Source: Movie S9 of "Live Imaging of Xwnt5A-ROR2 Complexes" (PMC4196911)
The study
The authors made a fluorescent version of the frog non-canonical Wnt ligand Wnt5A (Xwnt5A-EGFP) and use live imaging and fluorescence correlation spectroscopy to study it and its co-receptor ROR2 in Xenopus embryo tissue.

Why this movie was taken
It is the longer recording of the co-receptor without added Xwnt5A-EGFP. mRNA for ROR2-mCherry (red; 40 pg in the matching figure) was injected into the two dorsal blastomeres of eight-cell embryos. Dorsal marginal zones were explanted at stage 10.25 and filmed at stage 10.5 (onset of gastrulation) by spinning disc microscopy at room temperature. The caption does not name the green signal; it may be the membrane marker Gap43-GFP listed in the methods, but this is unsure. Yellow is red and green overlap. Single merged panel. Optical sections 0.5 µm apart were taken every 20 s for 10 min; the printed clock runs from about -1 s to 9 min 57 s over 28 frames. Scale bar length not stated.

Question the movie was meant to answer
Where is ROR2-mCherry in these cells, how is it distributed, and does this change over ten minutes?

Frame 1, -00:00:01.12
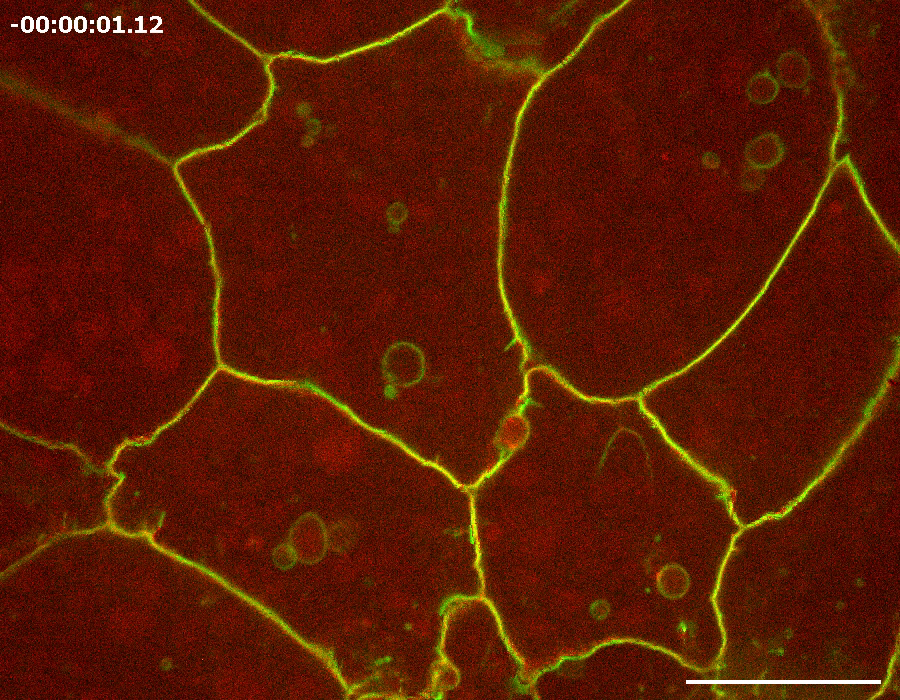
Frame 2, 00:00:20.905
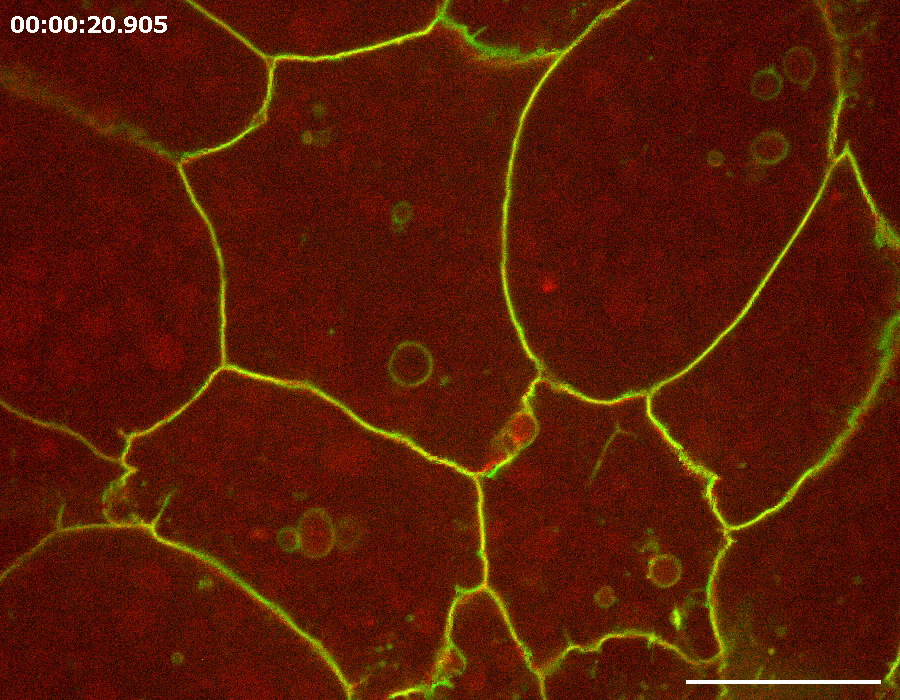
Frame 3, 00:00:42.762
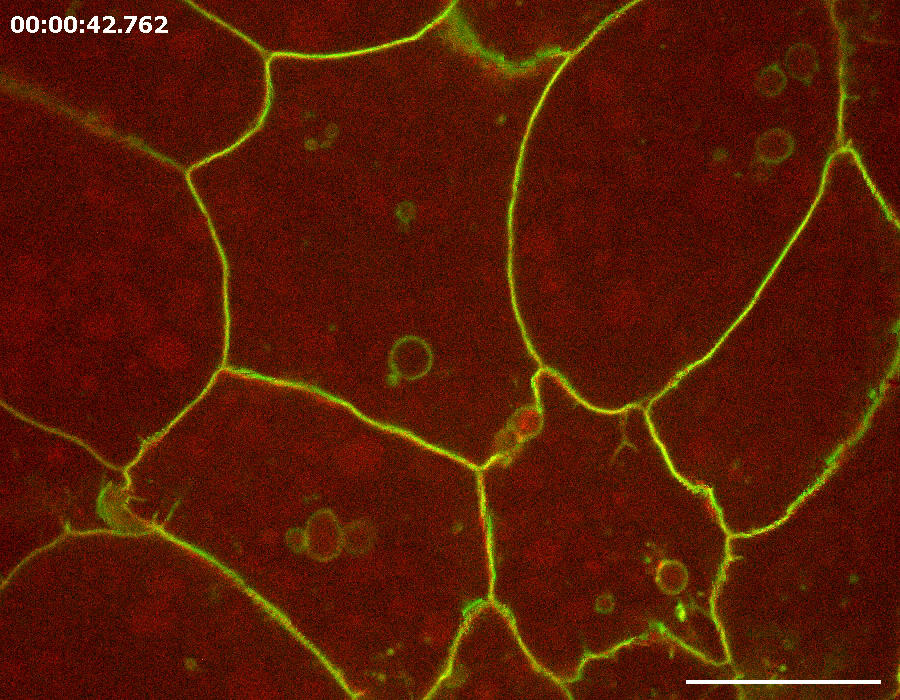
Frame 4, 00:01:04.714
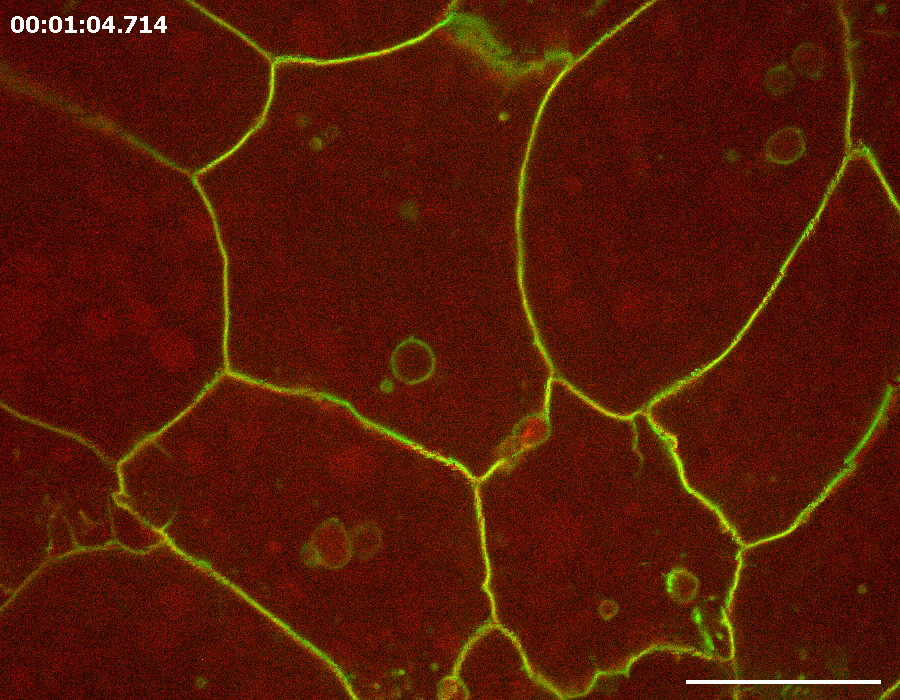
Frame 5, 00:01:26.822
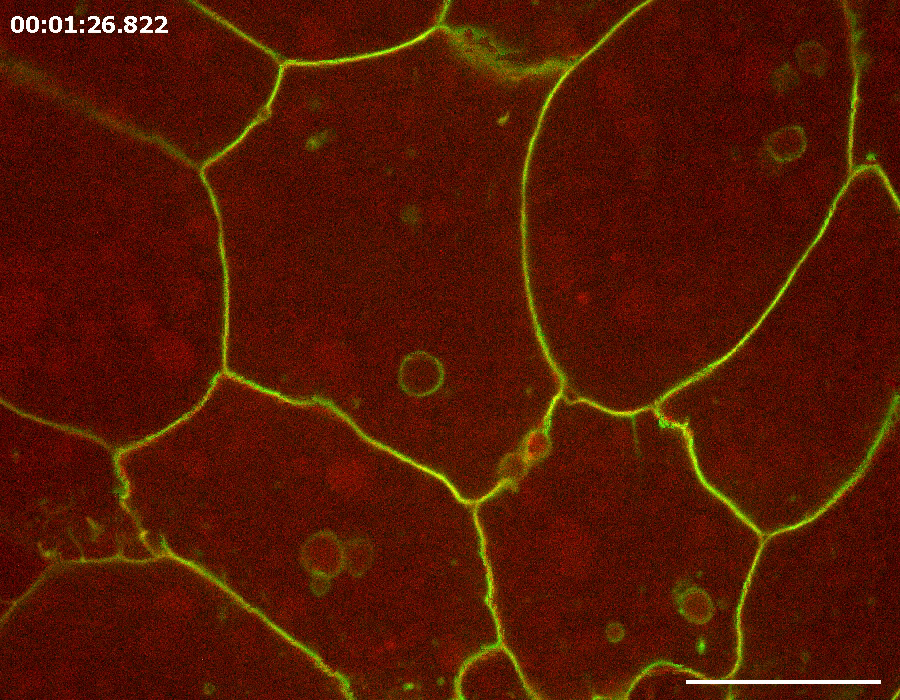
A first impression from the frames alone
One large vesicle loses the second label while keeping ROR2-mCherry. Frames: the rim starts rich in the second label and poor in ROR2. Over ten minutes its size hardly changes, but the second label falls by about 60% while ROR2 does not fall, so the ratio rises from about 0.2 to 0.6; most of the fading comes in the later frames. On the contacts ROR2 dims by roughly half and the ratio stays near 0.5. Inference: if both places bleach at similar rates, a constant rim signal means a net gain of receptor. Bleaching or defocus alone should dim both labels. A macropinosome or endosome recycling a lipid-anchored marker while receiving or retaining ROR2 would fit, and would show receptor trafficking without added Wnt5A. It is one vesicle, and the rim is dim against a cytoplasmic background.

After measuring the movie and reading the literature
Fading vesicle ring: mostly bleaching, then lost focus
In one frog embryo cell, one large vesicle seems to lose a green membrane label while keeping a red-tagged receptor, but until it drifts out of focus its green fades no faster than three of four measured cell borders; the faint red ring is real and rises slightly late, for a reason this movie cannot settle.

What cannot be settled comes first: the movie is one plane, without an uninjected control or organelle markers, so the vesicle's identity and the cause of its red signal are untested.

The vesicle is a smooth ring in the central cell, about 41 px across, bright in green and barely visible in red. Green is very probably Gap43-GFP, named in Figure 4B for the matching experiment.

The first reader's numbers hold for this one vesicle. Rim green falls from about 46 to 16 units, red goes from about 8 to 11, and the ratio climbs from 0.18 to 0.68. Red is well above random circles (SD 1.5, n=214), and its late rise, 7.0±0.5 to 10.4±0.2, occurs in 6 of 6 sectors. Compression leakage does not explain it in simulation.

The reading as sorting does not follow. At frames 20-22 the vesicle keeps 0.72 of its green; 3 of 4 contacts keep less at 21-24 (0.49-0.63) and 1 of 4 slightly more (0.76). The clear excess loss comes after frame 23, when the ring broadens from about 2.2 to 2.9 px, shrinks and blurs. Loss of marker from the vesicle is therefore not shown; bleaching followed by drift off the equator suffices.

The red is less clear. 2 of 4 contacts, both bordering this cell, gain ratio late (0.41 to 0.53; 0.37 to 0.44), and 2 of 4 do not, so the ratio is not a fixed reference. Weakly fading red exists, as in the lumen of the lower-left vesicle (15.9 to 14.5). Of three other vesicles, 0 of 2 interpretable ones show a lasting rim-red gain: upper right 1.4 to -1.2, lower left 3.3 to 4.0 after a peak of 6.1. But the lower-left ratio does rise, 0.14 to 0.32, and in the third, lower-right vesicle red goes 14.7, 0.3, 7.8 as it leaves focus. These two cases are confounded by red lumens.

Against my focus reading: the vesicle's ratio changes more than any path-traced contact's, its red did not dim early, and the red ring widens late instead of sharpening. A focal offset between channels stays an inference.

None of the 4 other movies opened could test repetition: S3 and S4 are short with saturated bodies, S8 and S10 have other label pairs.

The source calls ROR2 membrane staining stable and homogeneous. The nearest opened paper, PMC6821757, images Ror2/caveolin1 endocytosis in Xenopus; macropinosome recycling is known in human cells. Receptor gain on a vesicle without ligand would be new, but one faint ring does not establish it.

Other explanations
1. Real sorting: marker recycled, ROR2 retained or delivered. For: red rim rises about 1.3-1.5 fold late in 6 of 6 sectors of one vesicle and does not dim early. Against: no green loss beyond bleaching before defocus; no lasting rim-red gain in 0 of 2 interpretable vesicles. About 12%; mechanism untested.
2. Rim red is autofluorescent or poorly bleaching old material near the vesicle. For: green-free red granules and red-filled vesicles. Against: the signal is ring-shaped. No uninjected control. About 25% alone.
3. Green leaking into red by colour compression: simulated 4:2:0 adds 0.2-0.8 units and would fall with green. Rejected; the real codec was not checked.
4. Display rescaling: red noise SD 16.8 to 15.7 and background 85 to 79. Unlikely in this movie.
5. GFP quenching by acid: both tags should face the cytosol (established knowledge/inference). Unlikely, untested.

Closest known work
Nearest: PMC6821757 (opened, passages): partly the same institute; in Xenopus, live imaging of Ror2/caveolin1 endocytosis and Wnt5a-induced receptor clusters internalised by caveolin and clathrin routes. Differs: Wnt-induced clusters, not one large Gap43-rimmed vesicle without added ligand. PMC8325962 (opened, passages): human macropinosomes recycle membrane proteins through tubules, with a Myrpalm-mCherry membrane marker; no ROR2, no frog. PMC8325926 (opened, passages): Rab7 in Xenopus gastrulation; no ROR2 rim measurement in the passages read. PMC4196911 (opened): the source. Not opened, listing only: PMC10764289 (Wnt5b-Ror2 cytonemes), PMC9293668 (Xenopus cap-cell macropinocytosis imaging). What would be new is ROR2 gain on such a vesicle without ligand; this movie does not show it.

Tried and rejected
Red-versus-green radius as a focal-offset test: +0.60±0.21 px (23-25), -0.28±0.45 (26-28), inconclusive; red width went against it. Chroma leak simulation: too small. Free tracking of other vesicles lost targets, replaced by guided tracking. Slanted top-left contact: late integrals negative, discarded; the corner tile (0.29 to 0.54) is only suggestive, and the central tile includes the vesicle itself. Skeleton contact measure agrees in direction but was replaced by path tracing. S3/S4 body ratios: saturated, not used.

